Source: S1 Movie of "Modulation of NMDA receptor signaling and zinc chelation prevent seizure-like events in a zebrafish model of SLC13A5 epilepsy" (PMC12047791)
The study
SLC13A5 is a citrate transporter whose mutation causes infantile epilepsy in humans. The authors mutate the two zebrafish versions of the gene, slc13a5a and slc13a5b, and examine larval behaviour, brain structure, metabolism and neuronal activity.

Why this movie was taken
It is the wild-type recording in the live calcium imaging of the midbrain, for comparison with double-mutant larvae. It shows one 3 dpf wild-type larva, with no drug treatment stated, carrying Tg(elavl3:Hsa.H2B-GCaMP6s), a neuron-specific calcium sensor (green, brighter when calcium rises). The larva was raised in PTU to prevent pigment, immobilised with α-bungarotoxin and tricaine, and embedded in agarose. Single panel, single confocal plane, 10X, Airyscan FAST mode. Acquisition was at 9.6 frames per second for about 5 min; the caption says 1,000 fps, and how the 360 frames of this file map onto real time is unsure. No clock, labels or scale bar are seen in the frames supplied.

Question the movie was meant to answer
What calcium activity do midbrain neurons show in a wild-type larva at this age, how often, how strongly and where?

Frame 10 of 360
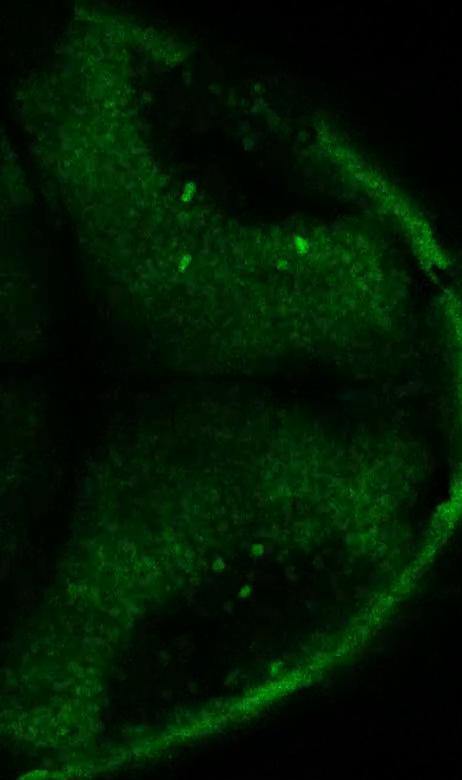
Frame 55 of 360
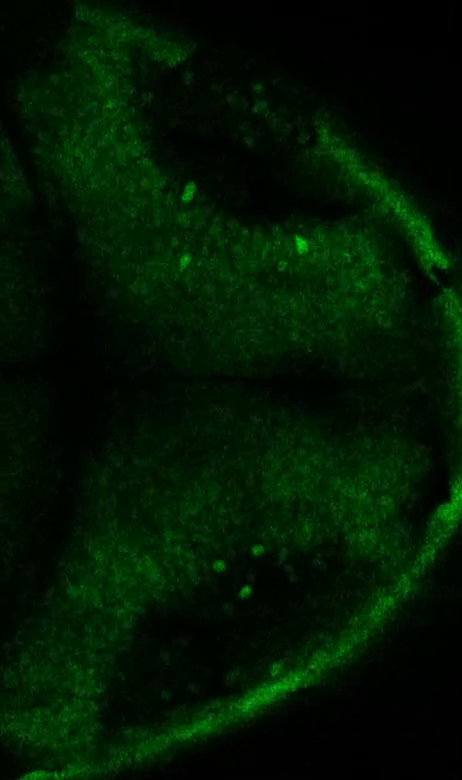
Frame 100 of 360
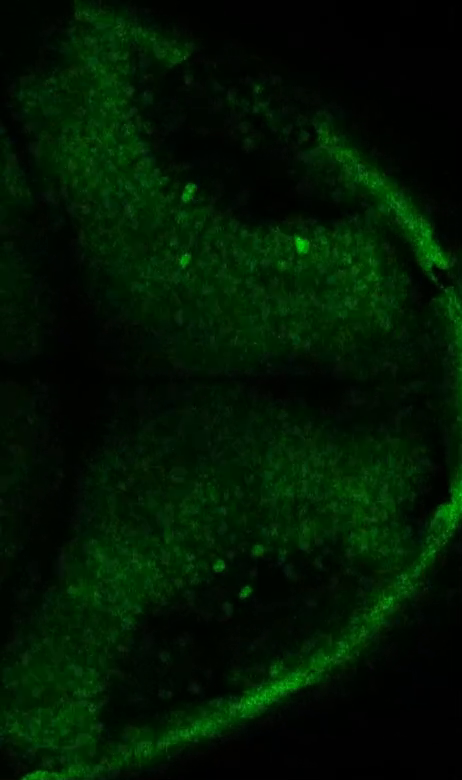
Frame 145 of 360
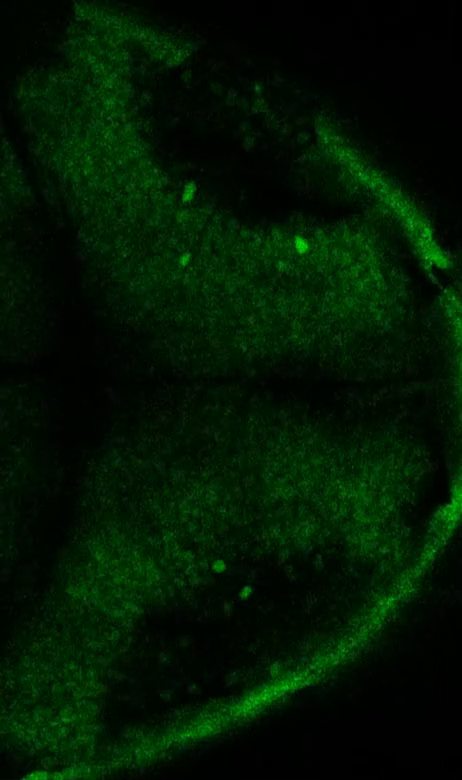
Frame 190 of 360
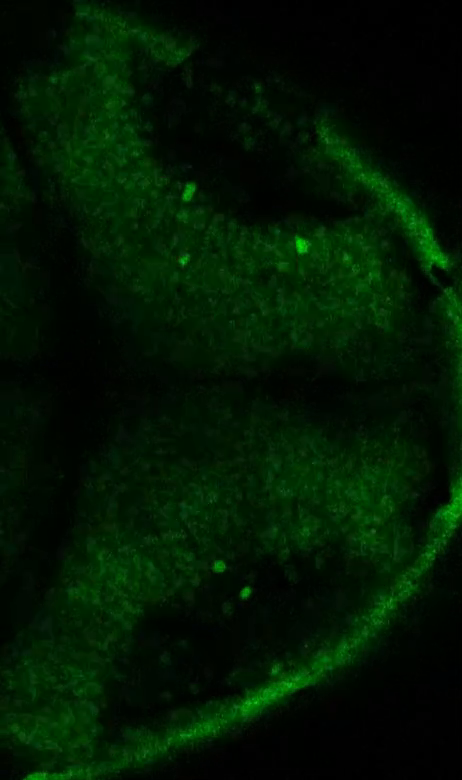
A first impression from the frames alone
One tectal neuron holds a bright plateau for about 80 frames, then loses nuclear GCaMP signal within about ten frames and never recovers. Seen: this nucleus starts as the brightest of its lobe, falls by about half, stays level, is still clear at frame 103, is near background by frame 113 and stays there to frame 360. Two bright nuclei a few cell widths away persist, so bleaching and a whole-field focus shift do not fit. Knowledge: nuclear GCaMP follows sustained firing slowly and falls when firing stops. Inference: a neuron may have left a persistently active or depolarised state in a single step. Rupture or death of the cell, loss of the sensor, or the cell leaving the thin plane are alternatives. A plateau followed by a one-way switch differs from all the other transients, which rise and fall.

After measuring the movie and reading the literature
One tectal neuron dims after long brightness
In one wild-type fish larva, a single nerve-cell nucleus stays bright for about a hundred frames and then dims within about ten frames while its neighbours hold steady, most likely because a long bout of activity ended, although death of the cell or its loss from view could not be tested directly.

What cannot be tested comes first. The files hold one colour, one plane and no voltage, so whether the neuron stopped firing, died or slipped from view is inferred.

What is seen is clear, in one nucleus of one larva. At the edge of the tectal neuropil a nucleus is bright when recording begins. It loses half its brightness in the first dozen frames, holds a plateau for about ninety frames, then at frame 104 falls with a time constant of 4.4 frames and stays low to frame 360. It changes by -65% across the event; seven other nuclei change by -4% to +8%. The image moves by at most a tenth of a pixel.

The first reader said the signal vanishes. A faint spot remains, 0.7 or 2.0 pixels from the old centre depending on registration. Random points come as close to a spot 2.6% of the time, so it is probably the same nucleus at rest. The spot faded nearly in place, with no fragments or cloud, though it widened slightly. Quiet neurons are often invisible here: 5 of 6 ordinary transient cells leave no nearby peak, so disappearance would not have meant death.

The speed of the fall fits an ordinary sensor response but does not prove it. Five of eight ordinary transients fall at 3.9 to 5.5 frames; three are slower, 10 to 14.5. The cell's own first decay is similar, 4.8, but onset decays occur in all six movies and may be optical. If the file spans the roughly 310 seconds of the published traces, the half-time is 2.6 seconds, near 2.19 for a nuclear GCaMP3. That time base is unproven, and at 9.6 frames per second the fall would be too quick for this reading.

A similar trace appears in 2 of 5 other movies, one cell each: a wild-type forebrain nucleus (to frame 212) and a mutant tectal nucleus (to frame 69). They fall more slowly, 8.7 and 11.0 frames, and neither leaves a distinct residual nucleus. A shared mechanism is not shown.

The end of a sustained high-calcium state is the best account, at about 70%. Exit from the plane and death or sensor loss keep about 12% each: drift is real in these movies and no death marker exists.

The paper neither describes nor plots this cell in its calcium figures or text. Neurons that fire steadily then stop, and bistable larval neurons, are known. What is left is a single instance of modest interest.

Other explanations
Cell left the focal plane, about 12%. For: drift exists, many nuclei in S2, S8 and S10 fade over 100-300 frames; the target widened and sagged slightly before the fall. Against: <=0.1 px lateral motion at the event, seven other nuclei steady, fall much faster than drifters. Axial motion of this one cell was not measured.
Death, rupture or sensor loss, about 12%. For: one-way, high calcium before, small widening in the fall, residual only moderately above chance. Against: no fragment, cloud or condensation seen; probable residual nucleus; speed within the range of ordinary transients. No death marker.
Bleaching or photoswitching, about 3%: may explain part of the frames 1-15 decay (three nuclei, tau 4.8, 5.3, 6.2; U3, the brightest on the plateau, barely shows it), but not a knee at frame 104 in one cell.
Video coding or splice, about 3%: compression is visible; no repeated frames and a progressive twelve-frame fall.

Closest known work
Nearest, opened in passages: PMC4244806: nuclear GCaMP3, half-off time 2.19 s after 10 spikes; hindbrain oculomotor neurons fire through a fixation, then stop, giving exponential-like falls. Same: sustained firing then a slow nuclear fall. Differs: behaviour-linked hindbrain cells, 6-8 dpf, different sensor.
PMC4584246 (opened in passages): larval zebrafish Purkinje neurons switch between tonic 'up' and bursting 'down' states. Differs: cerebellum, electrical recording.
PMC11458748 (opened in passages): same H2B-GCaMP6s line, 4 dpf, tricaine affects midbrain mildly. Differs: stacks each minute, counts of bright cells.
PMC11452489 (opened in passages): plateau depolarisations give strong calcium signals in cultured cortical neurons, hundreds of milliseconds.
PMC6021757 (listed by search only): spontaneous tectal activity.
Left as new: only the instance, a long bright state ending abruptly in one 3 dpf tectal cell. Eight title-and-abstract searches found no report of it, which is weak evidence of absence.

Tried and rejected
Gaussian fits after frame 107 latched onto a brighter neighbour and gave a false centre shift; replaced by subtracting the post-event mean. First population search listed many slow drifters and noise; tightened in a check. Chance estimate for the residual nucleus (about 0.3% in my first draft) withdrawn: it relied on a hand-set centre; random points give 2.6%. The draft claim that the S3 cell leaves a dim nucleus is withdrawn: faint signal is visible by eye, but the nearest peak is 8.1 px away and contrast is not above chance (14%); S2 likewise (8.0 px, 23%). The draft omitted the slow third transient (14.5+-5.5, poorly fitted). Matching to Fig 6C for the time base did not succeed. Onset decays occur in 6 of 6 movies (6-55 regions each), so the first decay is probably tied to scan start.

